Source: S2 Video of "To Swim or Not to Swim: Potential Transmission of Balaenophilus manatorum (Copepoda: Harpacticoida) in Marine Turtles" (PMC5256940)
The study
The authors collected this skin-dwelling copepod from captive-reared loggerhead sea turtle hatchlings, cultured it with turtle skin flakes at 25°C, and examined how it might pass from host to host by testing the mobility and feeding of its life stages.

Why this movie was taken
It is part of the description of movement in late stages. Live, unstained animals were placed singly in Petri dishes with filtered seawater and filmed through a magnifying glass (8-10x) with a colour camera at 25 frames per second; videos were analysed at 25% speed. Two clips follow each other: a copepodite V, which the on-screen label says is trapped by surface tension, then an adult ("The same for adult"). Appendages named in the paper include antennulae, antennae, a first leg modified for clasping, and legs 2, 3 and 4. No scale bar is seen in the two frames checked. A red clock is printed, but its units, whether it restarts between clips, and the playback speed are unsure.

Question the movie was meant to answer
Which appendages move when a copepodite V or an adult swims, and how do they move?

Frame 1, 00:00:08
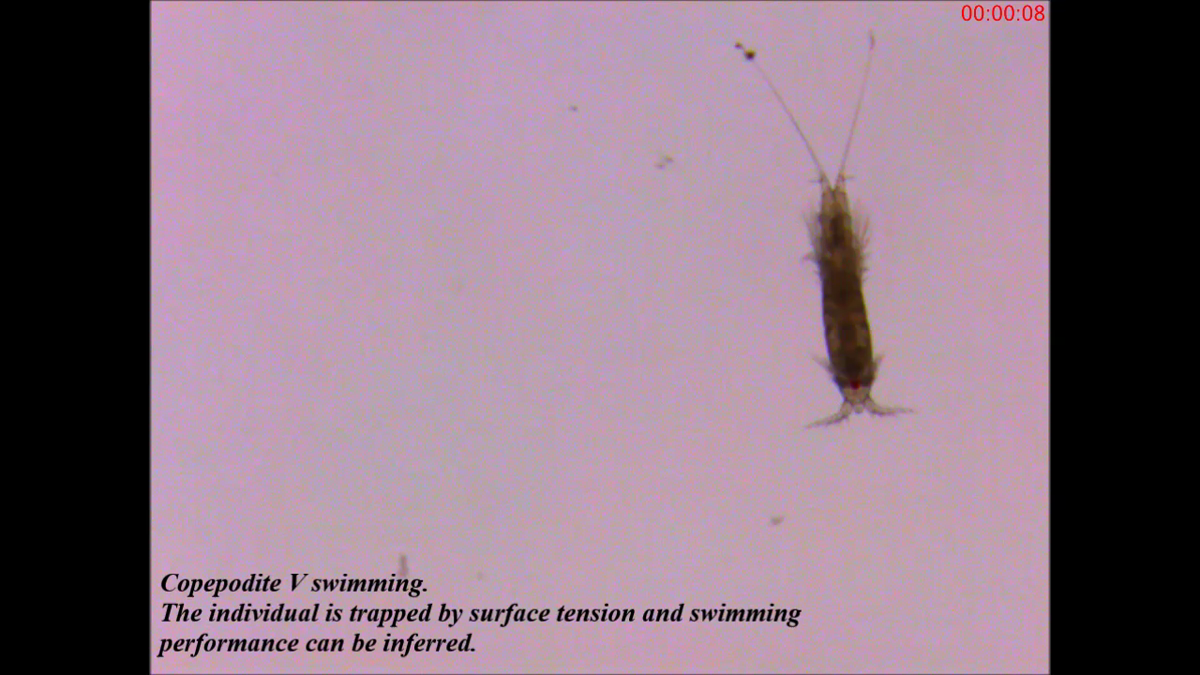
This copepodite V of *Balaenophilus manatorum* is the last juvenile stage before the adult, a crustacean that lives on turtle skin and must cross water, or wait for contact between hosts, to reach a new one. Its head end carries the red median eye and a pair of antennules held out to either side; two long caudal setae trail from the opposite end, one with debris stuck near its tip. The short projections beside the head are probably antennae or mouthparts such as maxillipeds, while the bristly fringes along the rear half are probably the long setae of legs 2 to 4, folded back under the trunk. The clasping first legs, which in adults carry three small claws on each of two branches (PMC10383839), are not clearly deployed here.

In copepods generally, paired swimming legs are coupled across the midline and driven by trunk muscles. Their setae spread on the backward power stroke, making a paddle, and collapse on the forward return, cutting drag. The movie asks which appendages this species uses to swim.

Here the label says surface tension holds the animal, so leg strokes may be easier to see, but its travel may not reflect free swimming. The body is straight, with antennules spread and fringes pointing largely backward, which fits a pause or the end of a power stroke; one frame cannot separate these.

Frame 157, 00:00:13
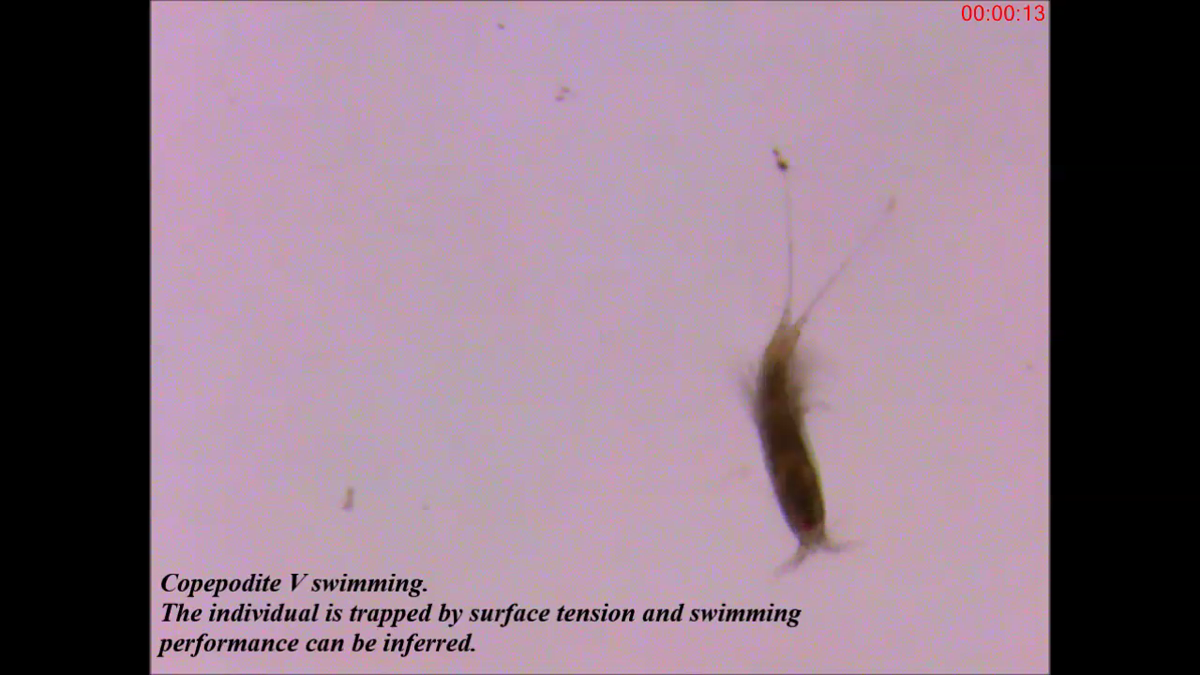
The copepodite alternates short pauses with leg beats and advances head-first, gaining roughly one body length on the drifting debris in about five clock units. It first lies still, then antennules and legs sweep back together in a blur that leaves the trunk bare; after further strokes it rests again with its legs folded for about 0.6 clock units before beating more continuously. During that later spell, bristly fans along the rear trunk, probably legs 2 to 4, and a two-branched limb just ahead of them, probably the clasping first leg, come out on both sides in matching pairs, then blur at the end. These matched positions fit left and right legs moving together, as in copepods generally, with spread setae pushing water backward; the sampling is too sparse to time a stroke or tell power from return.

The antennules stay mostly spread while the legs fan, so the full sweep at the start, with antennules drawn in, is not part of every beat. The head swings about 25 degrees one way and back, and the trunk ends visibly bent. Trunk muscles are probably flexing the body, perhaps steering or straining against the surface film.

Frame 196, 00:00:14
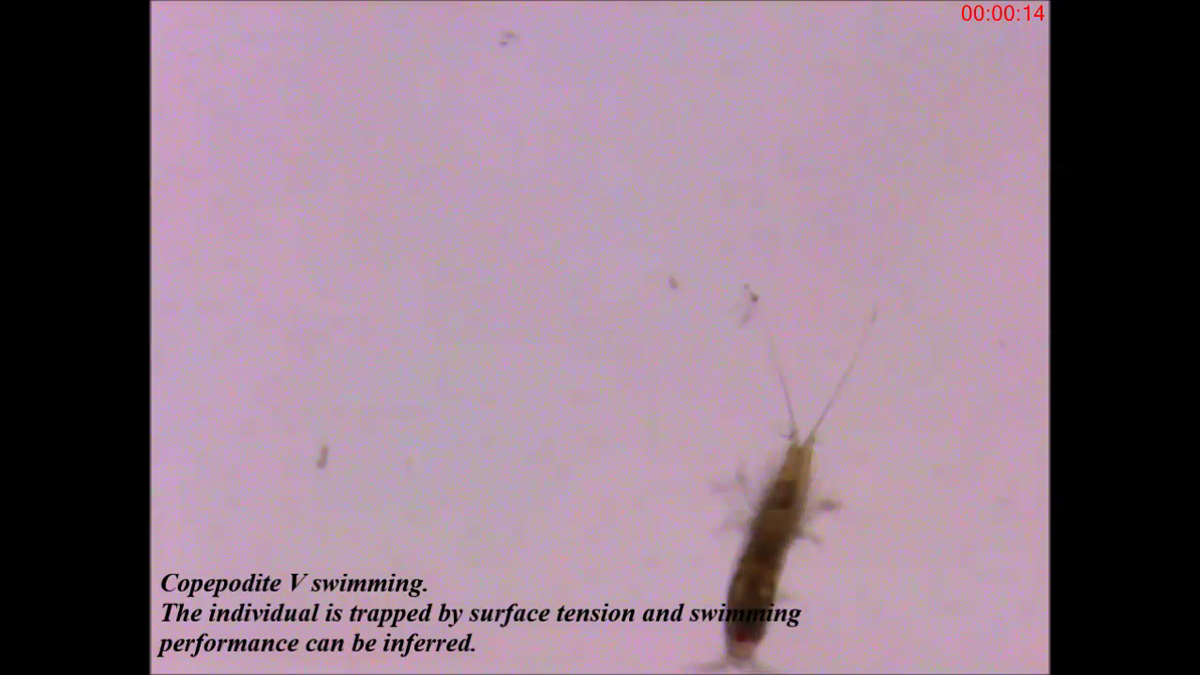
The copepodite is rowing with repeated leg beats and moving faster, roughly two-thirds of a body length past the drifting debris in about one clock unit, so the surface film does not pin it. Its legs alternate between matched, outstretched positions and folded or blurred ones at least three times; sampling could miss further beats. At full spread, a forward pair of slender limbs, probably branches of the clasping first legs, stands straight out while the bristly fans behind it, probably legs 2 to 4, angle backward, so the pairs need not move in unison.

A particle beside the animal is flung backward and outward faster than distant debris, then slows: direct evidence that the legs throw water behind them.

The antennules look spread when the legs are out and drawn in or blurred when the legs are swept back, perhaps beating in the same rhythm, though blur could explain this. The trunk straightens and the heading swings to the other side, probably from body flexion or uneven thrust.

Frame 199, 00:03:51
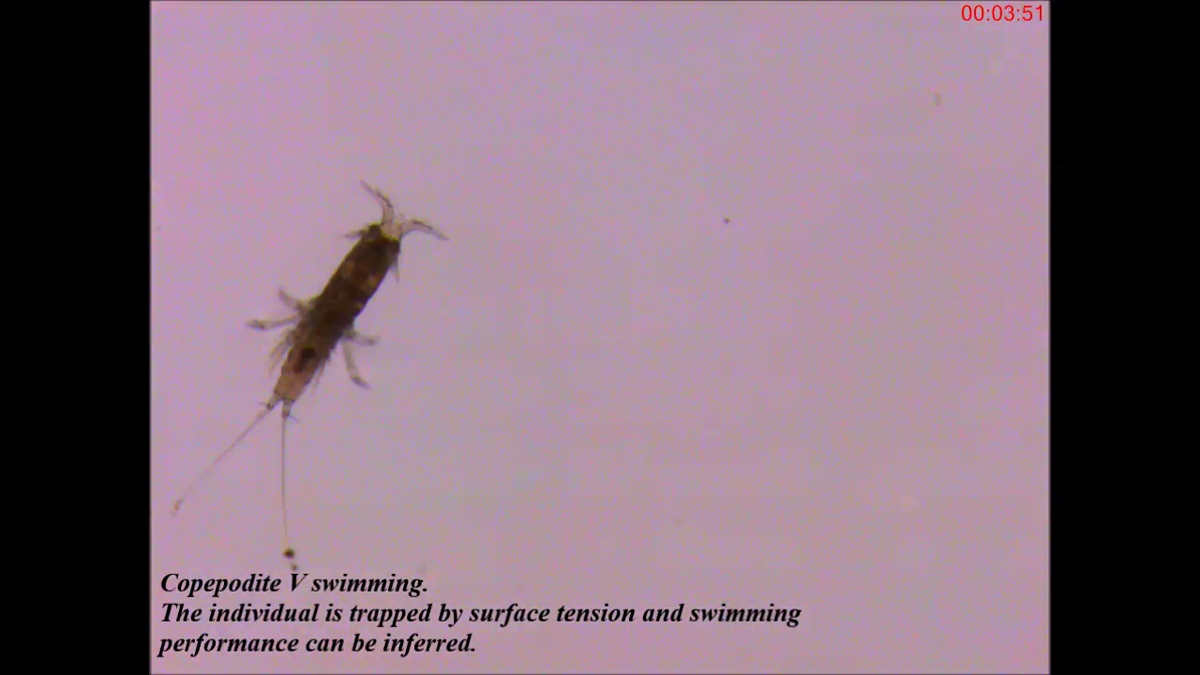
The copepodite still holds its limbs out in matched left and right pairs, now sharp enough to show their form. On each side two slender branches leave nearly the same point at mid-trunk: a short, bent one stands nearly straight out and a longer one with a bent tip angles backward. These are probably the two branches of the clasping first leg, which in adults of this species ends in three small claws on each branch (PMC10383839). The bristly fringes of the legs behind, probably 2 to 4, stay closer to the trunk. The grip-bearing leg can therefore be held out in open water while the swimming legs are folded back, although a single posture cannot show whether it strokes.

The antennules are spread with tips curving backward, and the projections beside the head also point rearward. Both could result from their own beating or from drag.

Debris near one caudal seta's tip suggests this is the same animal, now heading almost the opposite way. The large clock jump and changed surroundings leave its turn and speed unseen.

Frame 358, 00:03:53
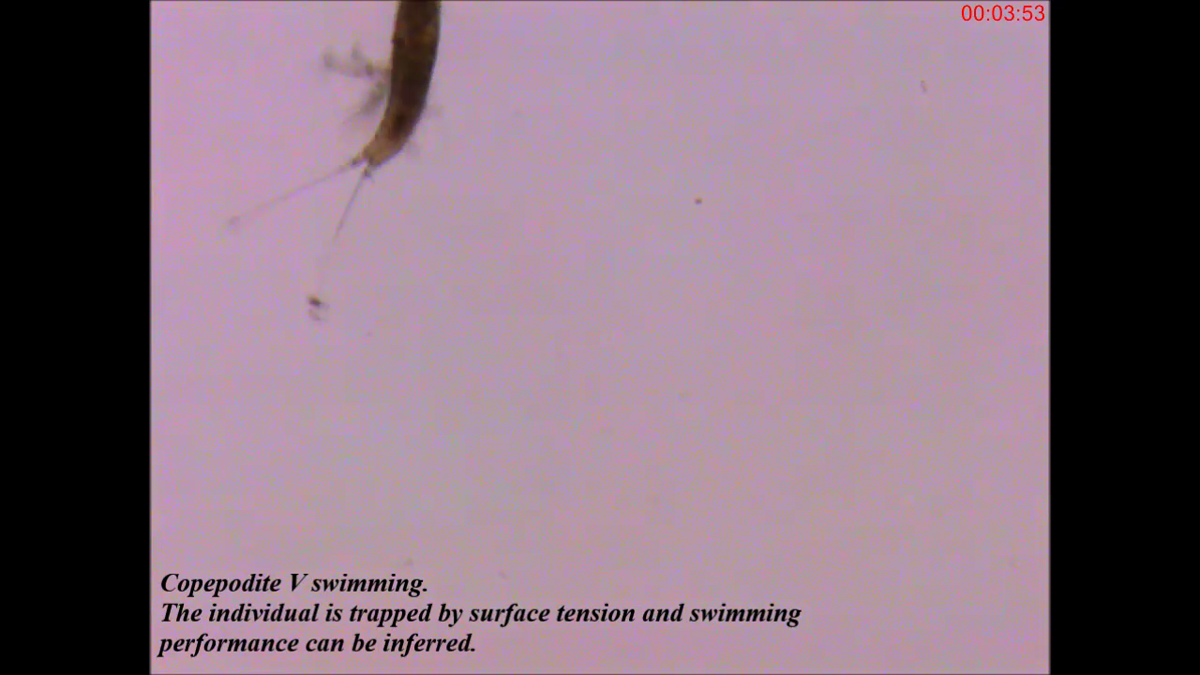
The copepodite breaks from a nearly still pause into vigorous rowing, advancing a little over one body length past the debris. In the first view of the burst its antennules are folded out of sight beside or beneath the head, exposing the median eye, and the setal fans of legs 2 to 4 have left both flanks, while the two-branched clasping legs still stand out with only one branch blurred. The antennules and fans therefore appear to move together, ahead of the clasping legs; because all this falls between two views, which of them starts cannot be told. The antennules then reappear and stay spread while the legs blur and the animal surges forward.

The legs next fan their setae on both sides, broadening the paddle. The trunk then bends one way and the other, with legs visible mainly on the concave side each time. Trunk muscles are probably flexing the body, helping it steer or resist the surface film. The one-sided view could mean uneven strokes, or rolling that hides the opposite legs; the still-separated caudal setae argue against a full roll. The surface film does not prevent progress.

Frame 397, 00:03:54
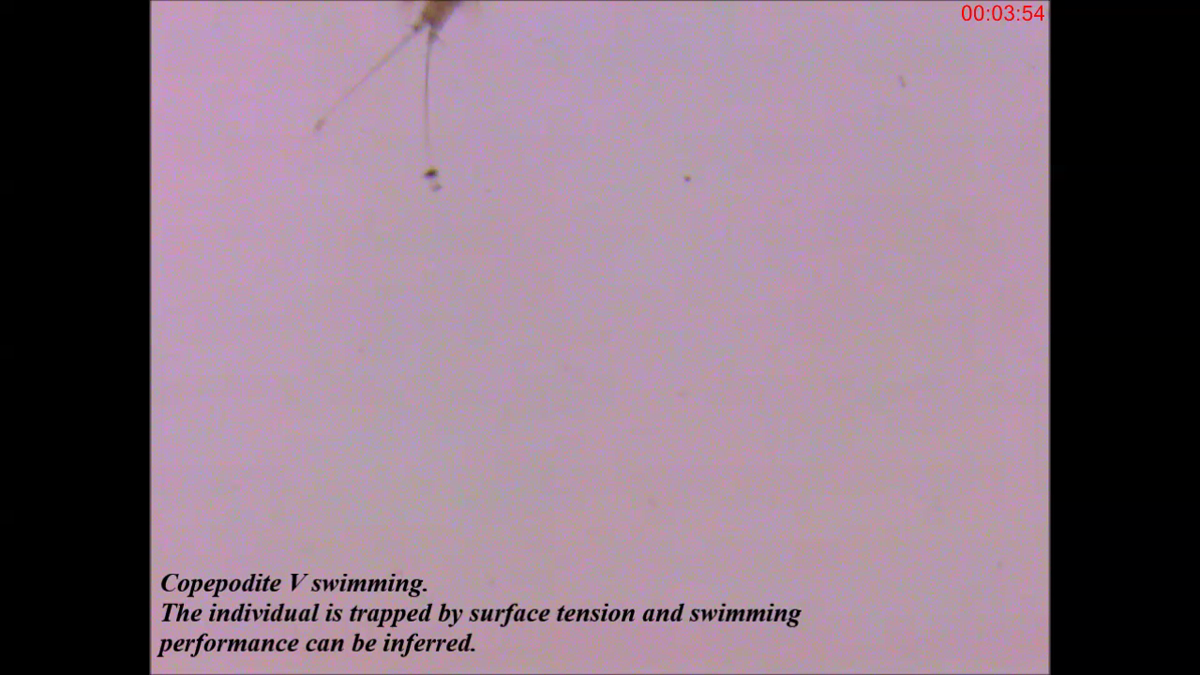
The copepodite keeps rowing head-first while its bent trunk straightens, and it advances about the length of its own caudal setae past the drifting debris. After a brief hold, it advances at every step, some larger than others, which fits repeated strokes, though sampling is too sparse to count them. Its front half is out of view, so neither the antennules' timing nor the forward legs can be followed.

The visible leg on the concave side opens its setae into a clearer fan, then bristles appear on the opposite flank too. Legs are therefore present and deployed on both sides, so the earlier one-sided view was probably due to bending or slight rolling, although uneven strokes remain possible.

Both caudal setae swing together by about 20 degrees as the tail end realigns, keeping a nearly constant angle between them. They do not beat independently here; they probably trail passively, with thrust coming from the legs.

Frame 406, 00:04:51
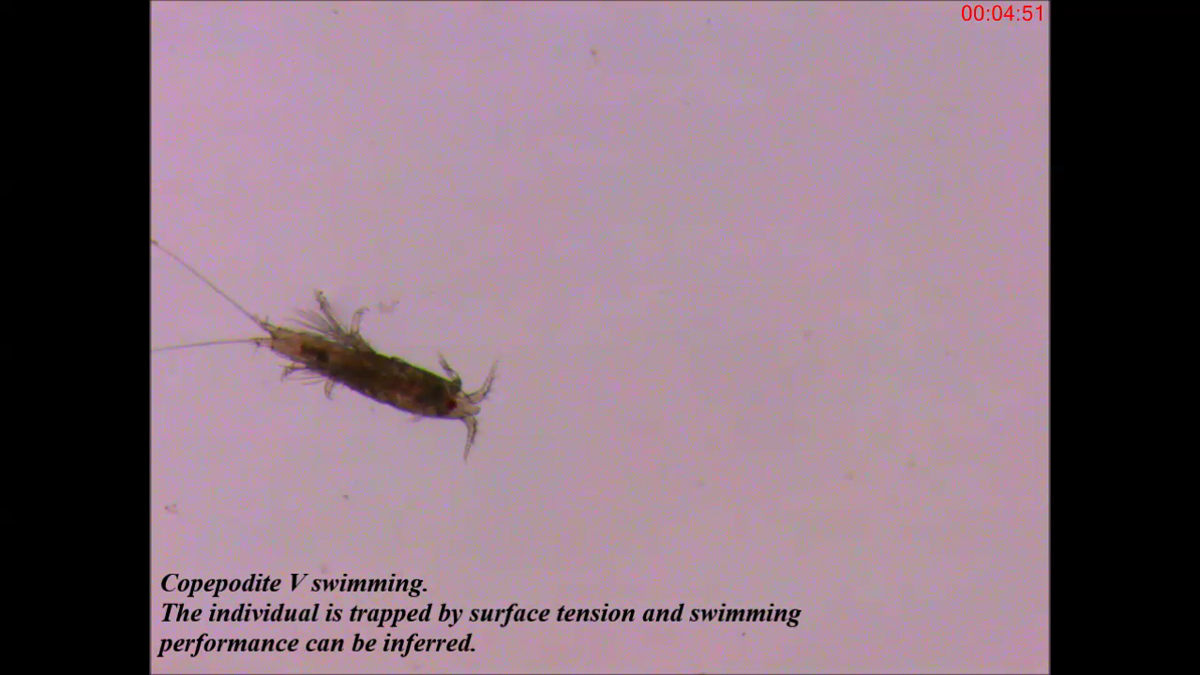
The copepodite is held in a spread posture, probably a pause, since its limbs and individual setae look sharp. Its antennules extend to either side, angled slightly forward, while a short and a long bent branch, probably of the clasping first leg, stand out at mid-trunk with the bristles of the legs behind lying back beside them. This repeats the resting posture held before the earlier burst: antennules and clasping legs extended, swimming legs folded back. One posture cannot show what comes next.

The limbs and setal fan reach much farther on one flank, and the projection beside the head is also more exposed there. Because the trunk is now nearly straight, bending cannot explain the difference. The matching bias at head and trunk makes a slight roll more likely than uneven leg strokes, although both remain possible.

The animal has come fully into view on a new heading, but the long clock gap leaves its turn, speed and identity with the earlier individual unconfirmed.

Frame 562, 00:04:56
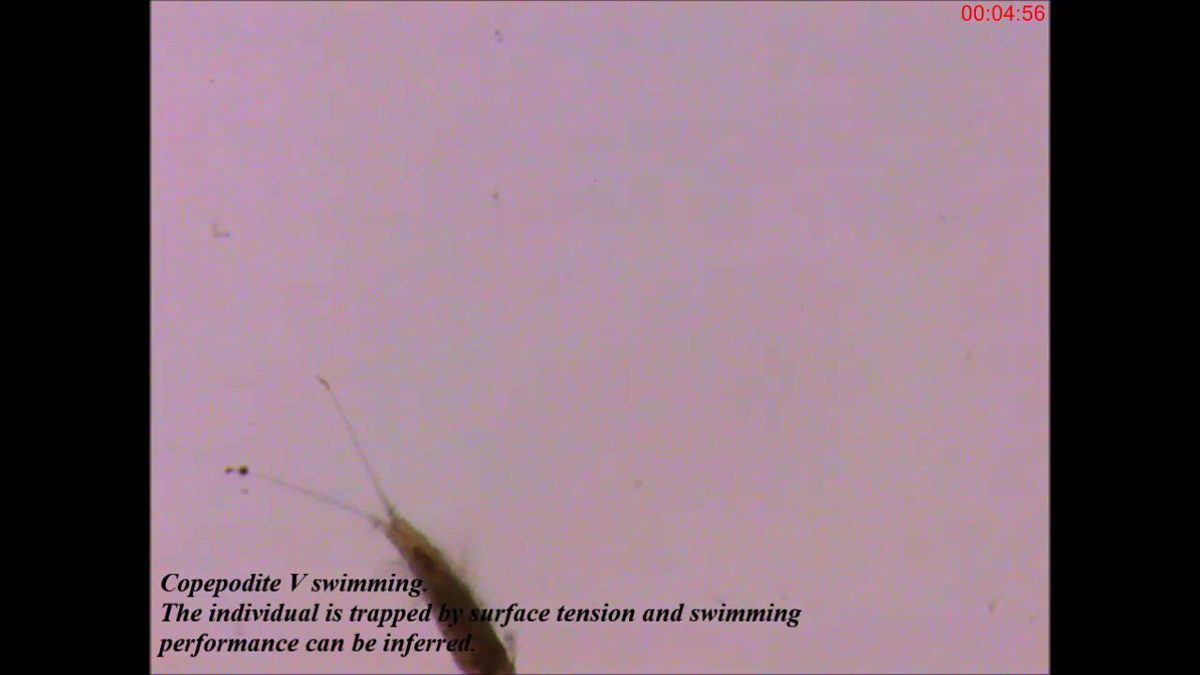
The copepodite passes from pause to rowing, advancing about one body length past distant debris. It keeps its spread posture for about the first quarter of the interval, then starts as it did before: in one view the antennules are drawn in and blurred, and the setal fans are smeared, while the clasping first legs still stand out on both flanks. The antennules are spread again in the next views, and they stay largely out, sometimes blurred, while the legs fan and sweep. Progress is modest until a final surge covers about half the distance, probably the sum of several strokes.

The projection beside the head shrinks from view once rowing starts, perhaps folding back or beating. Debris beside the larger fan moves away from the flank as the beat begins, against the drift of distant debris, again fitting water thrown by the legs.

The head swings slightly one way, then about 40 degrees the other, probably steered by uneven thrust or flexion. The caudal setae turn with the trunk at a steady angle, supporting passive trailing. Debris on one tip makes this probably the same individual, which the last note left open.

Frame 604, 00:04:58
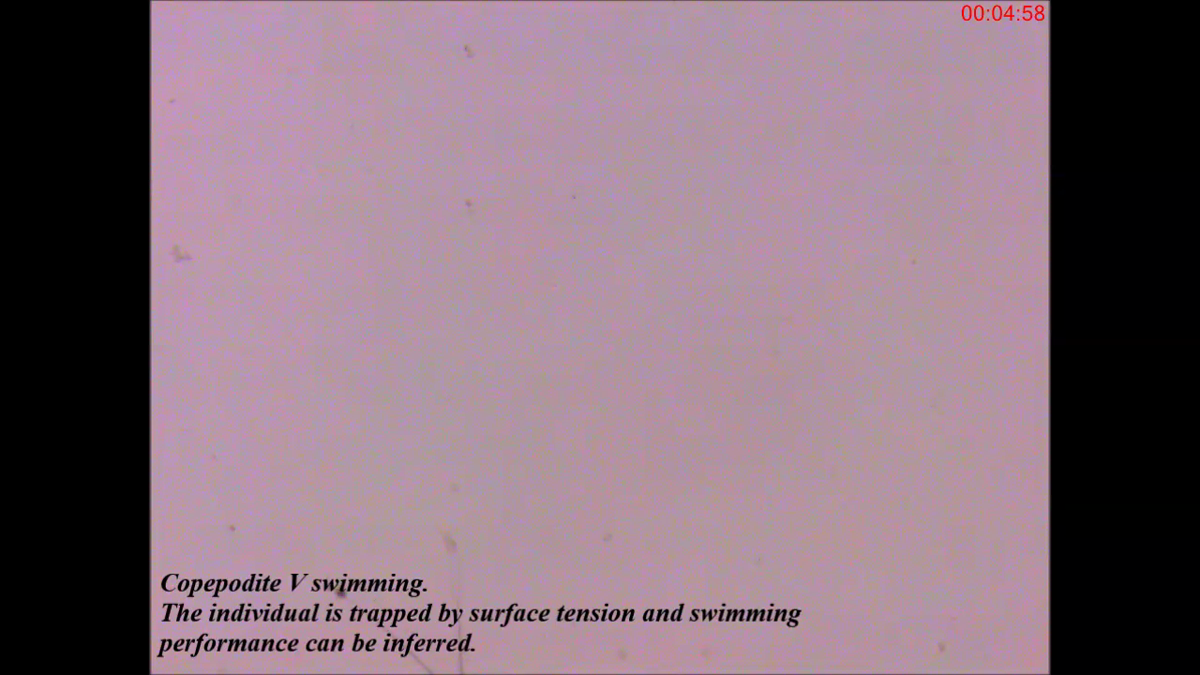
The copepodite keeps rowing head-first and swims out of view, advancing a little more than the length of its caudal setae relative to the drifting debris. The bristly legs open into a dense, blurred fan on one flank, then show on both flanks before leaving view. This fits continued strokes of paired legs, although the antennules and the full beat cannot be followed.

The trunk curves during the first beat, and the tail end then swings about 25 degrees and settles on the new heading while the animal still advances. The large fan appears on the outer side of this turn, where stronger thrust would help steer. Earlier, legs showed mainly on the concave side, so the visible flank does not reliably follow the bend; rolling could also expose one side.

The caudal setae keep nearly the same angle between them, and their tips blur at different moments. That fits passive trailing jerked by the strokes rather than independent beating.

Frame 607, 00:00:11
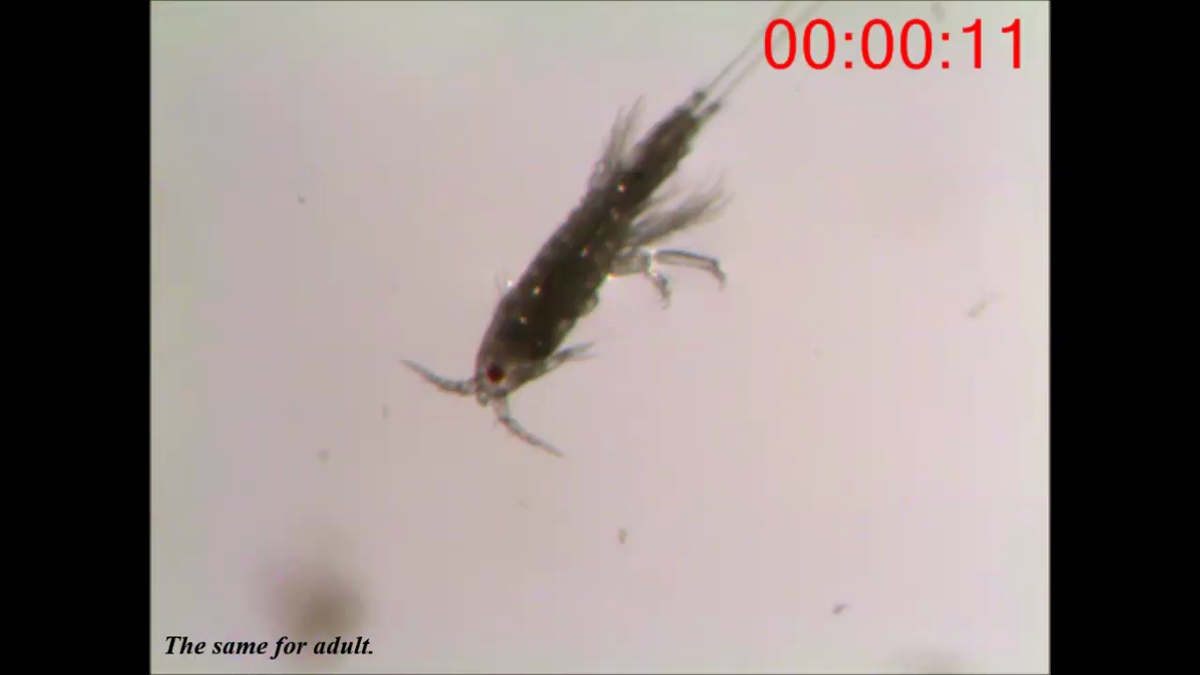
The movie now turns to the adult, a different animal with its own restarted clock, and it keeps the layout seen in the copepodite: spread antennules, a bristly projection beside the head, setal fans along the rear trunk and two trailing caudal setae.

One jointed limb stands out just ahead of the fans on one flank, forking into a short and a long branch with bent, hook-like tips and few obvious long setae. Its form suits the clasping first leg, used to grip turtle skin: in this species leg 1 carries three small claws on both branches (PMC10383839). It leaves the body at about mid-length, directly in front of the fans, so the fans are probably legs 2 to 4. The copepodite's paired, bent-tipped branches are probably the same leg, and the projection beside the head is more likely an antenna or mouthpart.

The limb's partner is hidden, so the adult is probably rolled to one side. The fans angle backward on both flanks, but one posture cannot show whether they or the clasping leg are beating.

